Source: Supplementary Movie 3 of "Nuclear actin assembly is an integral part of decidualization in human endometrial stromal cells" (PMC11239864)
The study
The authors culture primary stromal cells from human endometrium and treat them with dibutyryl-cAMP, a standard stimulus for decidualization (differentiation into decidual cells). They ask how actin inside the nucleus behaves during this process and when the stimulus is removed; decidualization is known to be reversible.

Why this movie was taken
It belongs to the withdrawal experiment. Cells expressing nAC-GFP (green), a GFP-tagged chromobody probe for nuclear actin, were decidualized with cAMP (192 h in the matching figure experiment, presumably the same here) and then cultured without cAMP. Live confocal imaging at 37 °C, single panel, green channel only. Filming starts 72 h after cAMP withdrawal (the related figure legend says 73 h), with one frame every 10 min for 310 min (32 frames). No clock is printed. Scale bar 20 µm.

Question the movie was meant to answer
What happens to the distribution and form of the nuclear actin probe signal over several hours, in cells from which the decidualization stimulus has been withdrawn?

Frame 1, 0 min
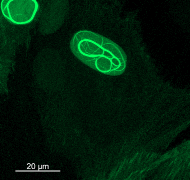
Endometrial stromal cells are fibroblast-like cells that differentiate into secretory decidual cells when cAMP rises, and they can revert when it falls. Actin cycles through their nuclei, imported by importin-9, with cofilin's part in import now disputed, and exported with profilin by exportin-6 (PMC12860355). Inside, it is usually monomeric or in short, transient polymers, and its assembly can affect transcription, for instance by freeing MRTF from G-actin. nAC-GFP recognizes both monomers and filaments (PMC6675784), so lines report filaments or bundles, while the even haze is unbound probe or probe on monomers and unresolved filaments. The experiment asks whether actin assembled under cAMP persists or comes apart once the stimulus is gone.

Three days into withdrawal, actin in the central nucleus is still heavily polymerized. Thick bundles curve into closed, joined loops within the roughly 30 µm oval, and finer filaments cross one loop and arc near the nuclear edge. The loops probably form because long, stiff bundles must bend within the envelope; their interiors are as hazy as the surrounding nucleoplasm, so nothing shows that they wrap nucleoli. A second nucleus holds similar rings, whereas dimmer neighbouring nuclei show no filaments, perhaps because they express little probe or lie partly outside the optical section. Faint stress fibres suggest some probe reaches cytoplasmic actin. One frame cannot tell whether the bundles are stable or disassembling. Probe binding might stabilize them, although stable nAC-GFP expression does not induce filaments in quiescent cells (PMC6675784).

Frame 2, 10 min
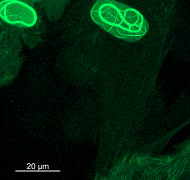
The central nucleus holds a dense actin network at 10 min, but how it came to this position cannot be read, because the opening picture is an exact copy of a later one and probably does not show 0 min. The roughly 17 µm offset and the mirrored network between the two pictures are therefore not evidence that the nucleus travelled or rolled during these 10 minutes.

The network itself has the same parts as in the opening view, seen from the opposite face: a large loop with a cross-link, a round loop on one side of the long axis and a small end loop, with long fine arcs running near the envelope on the other side. The thick bundles thus form one joined framework rather than separate rings. Fine strands cross the large loop, so thick bundles and thin filaments coexist.

In the other bright nucleus, the lower edge is buckled inward and the thick peripheral bundle follows it, so these bundles bend with the nucleus and are not rigid hoops. Both nuclei are rich in filaments, so three days of withdrawal had not cleared them. One trustworthy picture cannot say whether loss has begun.

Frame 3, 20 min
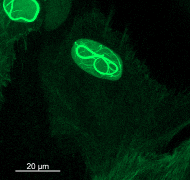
The cell body hauls its nucleus about 20 µm between 10 and 20 min, and the actin network travels with it, turning over and changing shape on the way. The cell's upper-right margin has pulled back to a ragged edge with streaks resembling retraction fibres, while its opposite side has spread. The other bright nucleus moves differently and the lower stress fibres hold, so contractile retraction is the likely driver.

The round loop and the fine arcs have each swapped to the other side of the long axis, yet the loops keep their connections. Such mirroring fits the nucleus rolling about its long axis better than bundles dissolving and reassembling. Rolling alone may not explain everything: the large loop has narrowed to a teardrop, and its two sides now converge on a thick junction. Bundles may be zippering together there, perhaps through crosslinkers, although a tilted loop would also look narrower, and the nuclear outline is about 10% smaller. The fine filaments within the loop are less distinct, and a short hooked filament lies near the envelope; one may have detached or left the focal plane.

The main bundles remain bright in both nuclei. The central nucleus shows nearly a fifth less filament signal, which a rolled or tilted network could explain, so actin is being rearranged without clear net loss.

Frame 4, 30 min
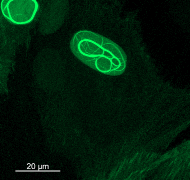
The nuclear actin network has relaxed into a more open shape as the cell stops hauling its nucleus. The central nucleus moved only about 3 µm, and the round loop and fine arcs kept their sides, so it did not roll over again. The cell's margin has advanced past where the retraction streaks lay, suggesting that the cell is respreading.

The pinched teardrop is a broad loop again, as it was at 10 min. Its thick junction has separated into two strands joined by a short cross-link. This weakens my suggestion of zippering: the strands were more likely overlapping in a tilted network or briefly pressed together. Fine filaments inside the loop are distinct again, and a thin strand now links the main bundle toward the envelope, near where the hook was. The filament signal is about the same as at 20 min.

This picture is identical to the opening one, so their likeness is a repeated image and not proof that the network returned to its starting form. It follows smoothly from 20 min, so 30 min is probably its true time.

In the other bright nucleus the inward buckle has rounded out along with its bundle, as expected of a flexible, elastic structure. The main bundles show no clear loss in either nucleus.

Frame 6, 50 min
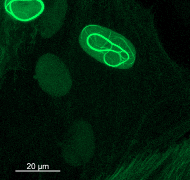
The central nucleus keeps its thick bundle network while its finest filaments change, which suggests that the two actin populations differ in stability. As the nucleus drifts about 5 µm without rolling, the large loop, its cross-link and the round loop hold their arrangement. In contrast, the filaments inside the large loop redraw from frame to frame and are now sparser, the arcs near the envelope have faded, and the wall between the round and end loops has thinned into finer strands. The filament signal falls by about 15% from 30 to 50 min, mostly in the last 10 minutes, while the haze barely changes. This could be the start of net loss, but local unbundling or a changed focal plane could also explain it.

Focus matters because two dim neighbouring nuclei have successively become distinct, probably as they entered the optical section, and are still sharpening. Their probe signal is even, with no resolvable filaments, so blur alone is unlikely to explain their lack of bundles. They may have little filamentous actin, or too little probe to show it.

The cell margin keeps advancing and is smoothing into a concave edge, consistent with respreading under tension.

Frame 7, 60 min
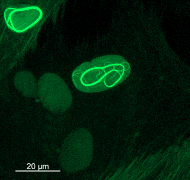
The central nucleus is again being dragged, and its thick actin bundles turn with it as one connected framework. It moves about 13 µm and swings by roughly 45° in the plane, while the large and round loops keep their relative sides, so this time it pivots rather than rolls. A dark gap has opened between this cell and the bright-nucleus neighbour, and the nucleus has moved away from it, suggesting retraction on that side. The dim nuclei shift the same way by smaller amounts, so some shared drift may contribute. The faint nucleus that lay beside the bright one is gone from there, and a faint nucleus now sits against the nearest dim one; if it is the same, it has jumped about 30 µm from where the gap opened.

The envelope now carries a shallow notch, probably from local cytoskeletal force, and the round loop has lengthened with the nucleus. The finest filaments have been redrawn: the long peripheral arc is gone, while a fan at one pole, a delicate ring at the other and straight strands inside the round loop are newly visible. Some of the fine-filament loss at 50 min was therefore turnover or a changed optical section. The total filament signal is nearly unchanged in this step but stays below its 30 to 40 min level.

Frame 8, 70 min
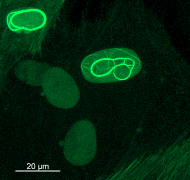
The central nucleus recovers a smooth oval as the pull on it eases, and its thick actin bundles spring back with it. It moves about 6 µm, but two dim nuclei shift 3 to 4 µm the same way, so part of this is shared drift. The envelope notch has gone and the stretched round loop is circular again, suggesting that the bundles bend elastically under load and recover within 10 minutes.

The fine filaments are redrawn again. Curly strands inside the large loop have given way to straighter ones, short filaments radiate toward the envelope, and a long peripheral arc is visible once more. Near one pole, the wall of the round loop thins into finer strands beside a brighter cross-link. This may be local unbundling or branching, though tilt could mimic it.

The other bright nucleus flattens, and nucleoplasm bulges slightly past its indented bundle, so the bundle does not line the envelope everywhere. Its bundle keeps its width, whereas the central nucleus's filament signal is about a quarter below its 30 min level. Because the dim nuclei are still brightening as they enter the section, this slow decline may be early disassembly or partly a shift of focal plane.

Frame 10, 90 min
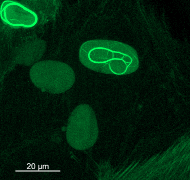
The thick actin framework persists while most of the fine filaments around it disappear from view. In the central nucleus, the peripheral arc and radiating strands are still present at 80 min, but by 90 min little remains beyond one straight strand at a pole and a few short or faint ones near the loops and envelope. The main loops and end cross-links keep their connections, so fine filaments have probably depolymerized or left the optical section rather than the network coming apart. Fine filaments came back after 50 min, but the total filament signal did not. It drops by another fifth here and is about 40% below its 30 min level, while the haze is almost unchanged. Net loss is therefore becoming likely, although the optical section may still be shifting.

The nucleus also pivots nearly 20°, and its large loop lengthens and straightens. The nearest dim nucleus turns the opposite way, carrying its small bleb with it, while the stress fibres hold roughly in place. Local cytoskeletal forces therefore seem to be turning individual nuclei. The other bright nucleus tapers and its indentation flattens as its cell's edge frays and retracts, and its bundles again follow the new shape at undiminished width.

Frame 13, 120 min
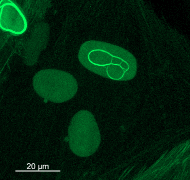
The central nucleus is losing filamentous actin steadily, through both its fine filaments and its thick framework. The filament signal falls in every 10-minute step, by more than a third since 90 min, and is now about 60% below its level at 30 to 40 min. The pole strand lasts to 110 min, alongside a short strand at the opposite pole, but neither is clear at 120 min. The main bundles grow slimmer throughout and their peak brightness starts to fall at the end, most clearly along one side of the round loop, yet their connections and cross-links survive. Filaments may be leaving the bundles without the loops breaking. The haze slips by under a tenth, and the other bright nucleus keeps its bundle width, arguing against simple bleaching. The dim nuclei have now levelled off in brightness, so a moving focal plane is a weaker explanation than before.

That other nucleus pivots toward the vertical and its underside indents again, with the bundle bending along. The faint nucleus beside it narrows and becomes lobed, probably squeezed by the same cell movements. The central nucleus tilts only slightly. Several nuclei and the stress fibres shift the same way by a few micrometres, so some of this displacement is probably shared drift.

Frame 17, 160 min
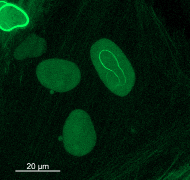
The central nucleus keeps losing filamentous actin, and now its framework is being dismantled. Its bundles thin and dim step by step over four frames, and the filament signal falls by about two thirds. The round loop fades first, to a barely visible arc, and the internal cross-links follow, being last distinct at 150 min. What remains is one slender, keyhole-shaped outline. No fragments appear, so filaments are probably leaving the bundles gradually along their length, perhaps with cofilin's help, and the thinnest elements vanish first. In purified systems, cofilin breaks single filaments several times faster than fascin-bundled ones (PMC10949937), which fits that order. The envelope stays sharp, the haze slips by only about 5% and the dim nuclei hold their brightness, which makes focus or bleaching a poor explanation, although tilt may hide part of the round loop. The haze does not rise as the bundles go, so freed probe is not visibly collecting in this plane.

This timing is not shared: the other bright nucleus keeps its thick bundle as it turns and re-indents, so disassembly may depend on how much actin or probe each nucleus holds.

The central nucleus also pivots about 40°, steadily. The faint nucleus beside the bright one, if it is the same one throughout, jumps roughly 19 µm by 150 min and then comes partly back, so cells are still pulling hard on their nuclei.

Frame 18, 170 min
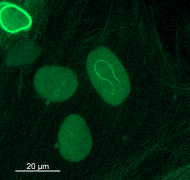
The central nucleus goes on losing filamentous actin, and the loss looks uneven along the remaining bundle. The keyhole outline is dimmer overall, but its rounded head is still continuous while both sides of its stem fade toward their ends. There, only faint strands and a short bar remain where the loops used to join, and the round loop's arc has almost vanished. Filaments may be leaving the bundle faster near these former junctions, perhaps because cross-linking there has weakened. However, the edges of all three well-resolved nuclei blur in this frame while cytoplasmic fibres become clearer, so a focal shift exaggerates the fading to some degree.

The other bright nucleus rounds up as its indentation becomes shallower, and its thick bundle follows without obvious thinning, so the two nuclei still differ in timing. The central nucleus and its dim neighbours all move 3 to 5 µm the same way, mostly shared drift or a collective pull, with little rotation. The faint nucleus has drawn out to a point, suggesting local tension.

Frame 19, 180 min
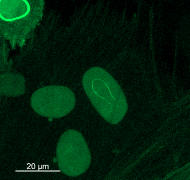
The central nucleus's loop is coming open as actin disappears from its former junctions. The rounded head is still continuous but dimmer, while both sides of the stem have shortened to loose ends; beyond them only faint specks remain of the short bar and joining strands. Loss may be advancing inward from these ends, and the specks could be severed remnants, which no earlier frame showed. They may equally be parts of a tilted bundle still in focus. The nearby cytoplasmic fibres have faded again, so the focal shift I suggested at 170 min is less likely to explain the loss.

The cells also recoil from one another. The central and dim nuclei move 7 to 9 µm one way, and the faint one about 15 µm, while the bright nucleus goes about 5 µm the opposite way. Its cell leaves a ragged, spiky edge beside a new gap, probably because adhesions released. That nucleus has lost its indentation, as if unloaded, yet keeps its thick bundle.

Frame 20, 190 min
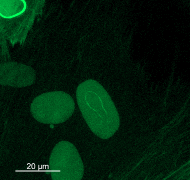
The central nucleus keeps losing filamentous actin, now by fading along the whole remaining loop. The rounded head is dimmer and patchy, with a weak spot on its shoulder, and the specks beyond the stem are no longer distinct. Both stem ends reach about as far from the head as before, so this step does not support my idea that loss was advancing inward from them; filaments leaving all along the bundle fits better. The specks, whether remnants or tilted strands, have depolymerized or left the section. The envelope is still sharp and the haze holds, so defocus or bleaching explains little of this.

The central cell is probably retracting too: a dark, ragged-edged zone has opened on the side its nucleus leaves, and a stress fibre there has gone. That nucleus moves about 7 µm while the nearest dim one moves under 3 µm, so drift is not enough. The bright nucleus keeps its thick bundle, while clearer fibres in its cell suggest renewed tension.

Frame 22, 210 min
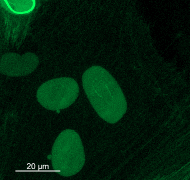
The central nucleus has nearly dismantled its last actin loop, which has now broken at the rounded head. By 200 min the apex is barely visible, failing near the weak shoulder seen at 190 min, and the two sides are separate strands. By 210 min each is a dim, patchy bar about 5 µm long, shortened mostly from the head side, with faint specks between. Fading along the bundle probably left weak stretches that then gave way, so loss is less uniform than I proposed at 190 min. Severing and depolymerization could both contribute, and tilt could hide part of the arch, but the sharp envelope and persistent haze argue against general defocus or bleaching. The other bright nucleus still keeps its thick bundle.

The central and nearby dim nuclei all move 5 to 7 µm the same way, largely together. The central cell's margin advances into the dark gap beyond that shift, suggesting respreading. The faint nucleus folds into two lobes just below its neighbour's tapering tail, which may be pressing on it.

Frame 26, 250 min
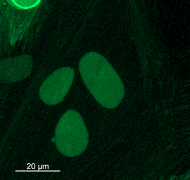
The central nucleus has completed the loss of its resolvable actin filaments. The two bars present at 210 min are gone by 220 min, with at most faint specks left, and none return through 250 min. Fine filaments reappeared within 10 to 20 minutes after the 50 min loss, so this sustained absence points to net disassembly. Severing, with depolymerization of the short remnants, could explain the rapid last step. The envelope stays sharp and the haze persists, so probe has not been lost, although very short or out-of-plane filaments would be missed. Whether the freed actin stays nuclear or is exported cannot be told from this probe.

The bright nucleus still carries its thick bundle where it remains in view, so disassembly is not synchronous between cells.

The nearest dim nucleus pivots about 35° and narrows as its bleb flattens into the outline, probably under changing cytoskeletal load. The lower dim nucleus moves over twice as far but keeps its bleb, so drift alone does not explain these movements.

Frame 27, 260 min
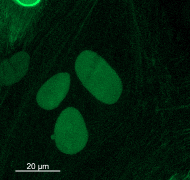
The central nucleus stays free of resolvable actin filaments 40 minutes after its last bars went, so nothing suggests reassembly. Its haze is even except for a dark transverse band in its upper third, barely visible at 250 min and now more distinct. Because the envelope stays smooth and the band runs roughly parallel to stress fibres that have sharpened nearby, a cytoplasmic cable is probably pressing a shallow groove into the nucleus and displacing probe. An internal fold or another probe-poor region is also possible.

The cells keep loading their nuclei separately. The central nucleus tilts several degrees and moves about 2 µm, whereas the nearest dim nucleus moves nearly 3 µm in a direction roughly at right angles to it, so the two part by more than shared drift can produce. The faint nucleus swings and bends into two lobes with a crease between them, as it did earlier under its neighbour's tail.

The bright nucleus still shows its thick bundle at the visible edge, so persistence and complete loss continue side by side.

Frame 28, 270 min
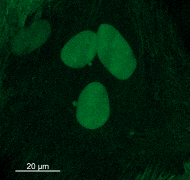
The central nucleus still holds no resolvable actin filaments, 50 minutes after its last bars disappeared, so the disassembled state is lasting even while the nucleus is jostled. Its haze remains even apart from the dark band, now broader and less sharp, as if the cable I proposed were pressing less focally or the nucleus had tilted.

The central, lower dim and faint nuclei all move about 14 to 16 µm the same way, probably field drift or a pull through the whole cell layer. The nearest dim nucleus moves about 22 µm, so roughly 7 µm is its own, and it ends up pressed against the central nucleus. Their signals do not add at the contact, so they probably abut rather than overlap. It has also broadened, and a small bleb shows again on its flank; the lower nucleus's bleb stands out on a narrower neck. Both probably reflect changed load.

The bright nucleus has left the field, so its bundle's fate can no longer be followed.

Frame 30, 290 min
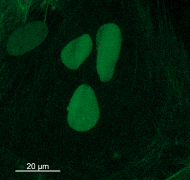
The central nucleus remains free of resolvable actin filaments 70 minutes after its last bars disappeared, even as it is reshaped. It pivots about 35° to near vertical and narrows from roughly 15 to 12 µm. At 280 min its dark band has become an oblique crease that meets a dent in the outline, and by 290 min only a dim shoulder remains. Envelope folding under changing cytoskeletal load therefore fits at least as well as the pressing cable I proposed.

The nearest dim nucleus separates from it by about 2 µm, narrows and gains a similar dark band. Since that nucleus never showed filaments, such bands probably reflect nuclear deformation, not actin disassembly.

Its bleb is no longer visible by 290 min, and the lower nucleus's bleb flattens into a small bump, by partial resorption or tilting. The faint nucleus smooths into an unlobed oval, as if unloaded, while its neighbour's edge pulls back, leaving a thin strand that may be a retraction fibre.

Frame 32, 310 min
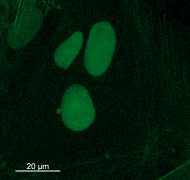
The central nucleus ends the movie without resolvable actin filaments, 90 minutes after its last bars disappeared, so the network shows no sign of rebuilding. It rounds back from about 12 to 14 µm wide, its dent smooths out and its haze stays nearly even, so relieving the nuclear deformation does not bring filaments back.

The nearest dim nucleus loses its dark band too, supporting reversible deformation as the cause. The lower nucleus's bleb stands out again as a bead on a thin neck, making tilting likelier than resorption for its earlier flattening. The faint nucleus steepens as bright fibres come to cross it; they continue beyond its outline, so they are probably stress fibres of the adjoining cell edge, not nuclear actin. About 3 µm of the movement is shared drift.

Overall, one nucleus lost its network gradually, with its filament signal declining from about 50 min, roughly 60% lower by 120 min and gone by 220 min, while another kept its bundle until it left view. Reversal of decidualization could explain the loss, but this movie has no cAMP-maintained control.

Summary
Nuclear actin is normally mostly monomeric or in short polymers, but three days after cAMP withdrawal the central stromal nucleus still held thick, looped bundles and finer filaments. While its cell retracted and respread, the nucleus was dragged, rolled once (10 to 20 min) and pivoted. The thick loops moved with it and kept most of their connections, while the fine filaments changed every 10 to 20 minutes. The picture at 0 min is an exact copy of the one at 30 min, so nothing can be concluded about the first 10 minutes.

Loss was gradual. The filament signal declined from about 50 min, was roughly 40% lower by 90 min and 60% lower by 120 min. Fine filaments went first and the bundles slimmed; then the round loop and cross-links faded, and a slender keyhole outline remained at 160 min. It opened near its former junctions by 180 min, broke at its head by 200 min and was gone by 220 min, with no return through 310 min. Filaments probably left along the bundles, with severing near the end. The other bright nucleus kept its thick bundle until it left view after 260 min, and the dimmer nuclei never showed filaments.

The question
In one nucleus, the probe signal changes over about three hours from thick, connected loops to an even haze. The haze does not brighten as the filaments go; it slips by roughly a fifth from 60 to 260 min, while neighbouring nuclei hold or gain brightness. The sharp envelope, steady neighbours after 110 min and lasting absence make net disassembly likelier than defocus or bleaching. Before about 100 min the dim nuclei were still entering the optical section, so part of the earliest decline could be a focal shift.

For that nucleus the answer is clear, but for withdrawn cells in general it is partial: the other filament-bearing nucleus kept its bundle as long as it was visible. The authors' two movies filmed with cAMP present show the reverse, filaments forming and lasting to the end of about 12 hours, but at an earlier stage of treatment. The withdrawal movie has no cAMP-maintained control, so it cannot show that withdrawal caused the loss, or where the freed actin went.

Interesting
Neighbouring nuclei differ in actin state. By 160 min the filament-free nuclei have haze similar to the central one, so low probe alone poorly explains their lack of bundles; they may have disassembled theirs earlier or never built any. The difference is clear, its cause unknown. Tracking many nuclei from cAMP treatment onward, with phalloidin staining and decidual markers, would test this.

Thick bundles outlast fine filaments and bend with the nucleus, recovering within 10 minutes. Crosslinking could explain both: fascin bundling slows filament breakage by cofilin in purified systems (PMC10949937). Probe binding could also stabilize them, though stable nAC-GFP expression does not induce filaments in quiescent cells (PMC6675784). I am fairly sure of the flexing, less of the difference in stability. FRAP, crosslinker or cofilin depletion, and a range of probe levels would help.

Nuclei move up to about 20 µm in 10 minutes, one faint nucleus perhaps farther, and two carry small blebs that come and go from view. Cytoskeletal pulling probably drives much of the movement, though some is drift. The blebs might mark weak lamina. Myosin inhibition, fixed position markers and lamin imaging in z-stacks would test these ideas.

